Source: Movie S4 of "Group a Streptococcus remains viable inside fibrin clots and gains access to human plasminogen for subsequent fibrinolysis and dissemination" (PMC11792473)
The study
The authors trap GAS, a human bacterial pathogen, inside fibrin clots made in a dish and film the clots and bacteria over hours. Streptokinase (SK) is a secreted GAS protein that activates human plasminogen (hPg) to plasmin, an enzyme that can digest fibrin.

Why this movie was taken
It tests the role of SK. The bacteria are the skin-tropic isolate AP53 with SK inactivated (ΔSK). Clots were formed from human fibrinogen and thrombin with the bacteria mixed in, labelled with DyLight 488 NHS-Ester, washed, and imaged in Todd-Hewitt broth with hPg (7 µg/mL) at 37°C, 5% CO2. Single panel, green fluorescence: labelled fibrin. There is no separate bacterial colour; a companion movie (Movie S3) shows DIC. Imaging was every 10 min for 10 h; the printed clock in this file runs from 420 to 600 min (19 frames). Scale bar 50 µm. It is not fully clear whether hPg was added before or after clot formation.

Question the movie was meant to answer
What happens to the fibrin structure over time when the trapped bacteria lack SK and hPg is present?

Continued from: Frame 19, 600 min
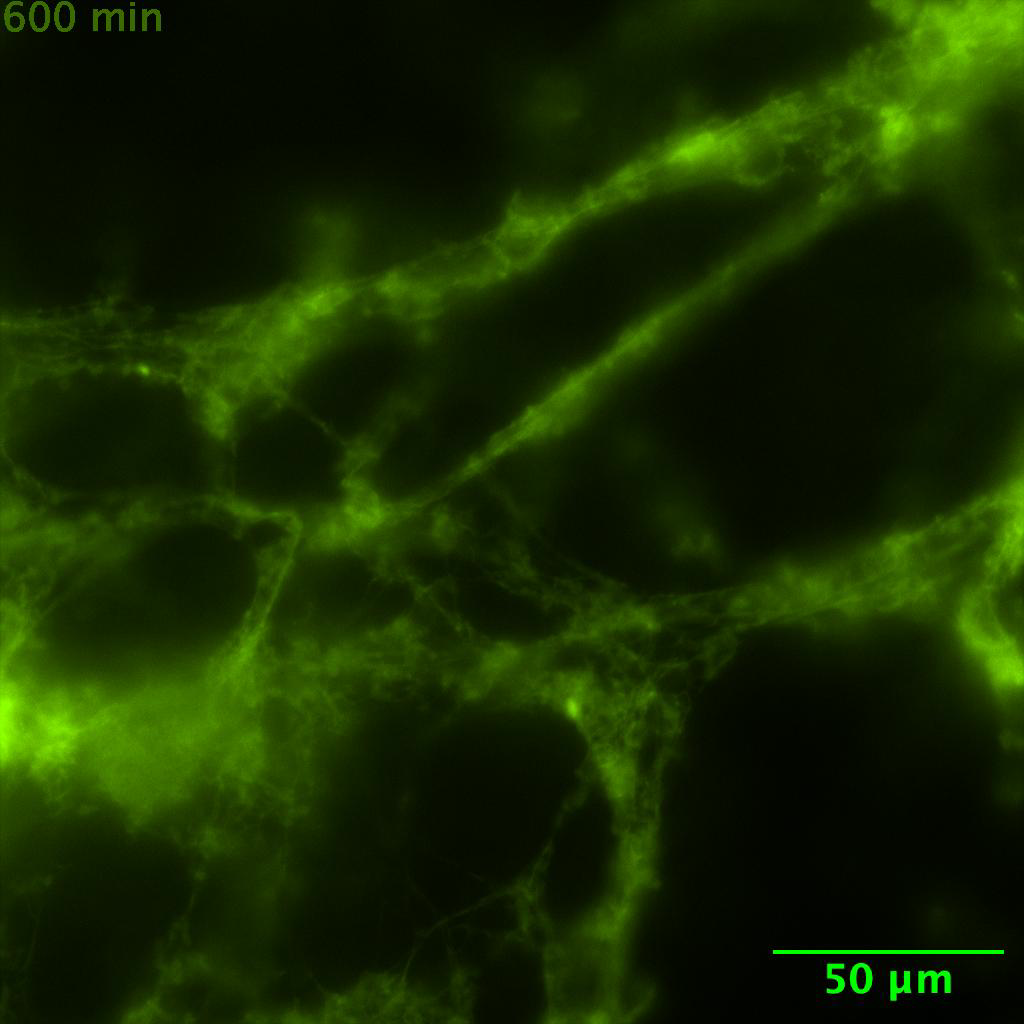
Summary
Fibrin, polymerised by thrombin, forms the scaffold holding the bacteria. Plasminogen in the broth can dock on its lysines but cuts nothing until activated; streptokinase would normally supply that step, and these GAS lack it.

By 420 min the fibrin is already strongly heterogeneous, with thick cables and dense masses surrounding fibrin-poor spaces tens of micrometres wide. The companion DIC movie (S3) shows the same field, and places most bacteria along the cables and inside the masses rather than in the spaces. From 420 to 600 min this architecture persists. The long straight strand, the thin bridges between spaces, the bent strand and the fraying fibrils stay connected, and most space widths stay within about 1 µm. The fibrin signal falls about an eighth in one step between 420 and 430 min, together with the DIC light, and then only about 6% more by 600 min. Both declines are nearly even over thick and thin fibres, so imaging conditions and slow bleaching explain them better than lysis. Landmarks shift by only 1–2 µm, and the bacteria shift with them.

The system therefore looks nearly static, probably because little plasminogen becomes plasmin. Bacterial coverage in S3 also stays level, so little net growth occurs in this window. Plasmin activity was not measured, and what shaped the network before 420 min is unknown.

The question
Around trapped ΔSK bacteria, with plasminogen present, the fibrin structure persists from 420 to 600 min without visible progressive digestion. The 420 and 600 min frames show this best, with 460, 520 and 550 min confirming that the same fine bridges and cables survive throughout.

The contrast with the wild type strengthens the answer: with plasminogen, most labelled fibrin in companion movie S2 disappears between about 210 and 260 min. Labelled fibrin can therefore be lysed around SK-producing bacteria.

The movie still answers the question only partly. It is clear about late stability, but the first seven hours are missing, so early lysis or displacement of fibrin could have made the large spaces. One field cannot represent the whole clot, and the wild-type clot is a different, denser field. Streptokinase as the cause is supported, but a complemented strain, evidence that the ΔSK bacteria are alive, and proof that this plasminogen can be activated would be needed to establish it.

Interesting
First, bacteria and fibrin are gathered together into cables and masses, leaving wide spaces poor in both. Colonies growing inside the spaces are therefore an unlikely cause. Fibrin may have drawn together with its bacteria, clotting may have been uneven, or some early lysis may have occurred. Similar fibrin cables and spaces are present in the first frames of the wild-type movie S2, so this pattern need not take hours of infection to form. Imaging this field from 0 min, alongside a bacteria-free clot, would separate these.

Second, straight cables coexist with slack, curled fibrils, and landmarks move slightly, not all quite equally. This could mean uneven load and slow creep, though drift is at least as likely because the bacteria move the same way. Slack fibrils could also be fibres partly cut earlier, since plasmin can make thick fibrin fibres lengthen and curl without breaking (PMC4340865). My confidence in tension is moderate, and in creep or earlier partial cutting low. Laser-cutting a strand would test tension; fixed reference beads and factor XIII inhibition would test creep; a plasmin inhibitor from the start would test early cutting.

Third, a few compact bright spots persist on fibrin beside the spaces. They may be fibrin aggregates, or bacteria, since NHS-ester dye also labels bacterial surface amines and if so would dilute as cells divide. No distinctive single cell marks them in the DIC movie. My confidence in either is low. A bacterial DNA stain or GAS antibody, with separately labelled fibrinogen, would distinguish them.

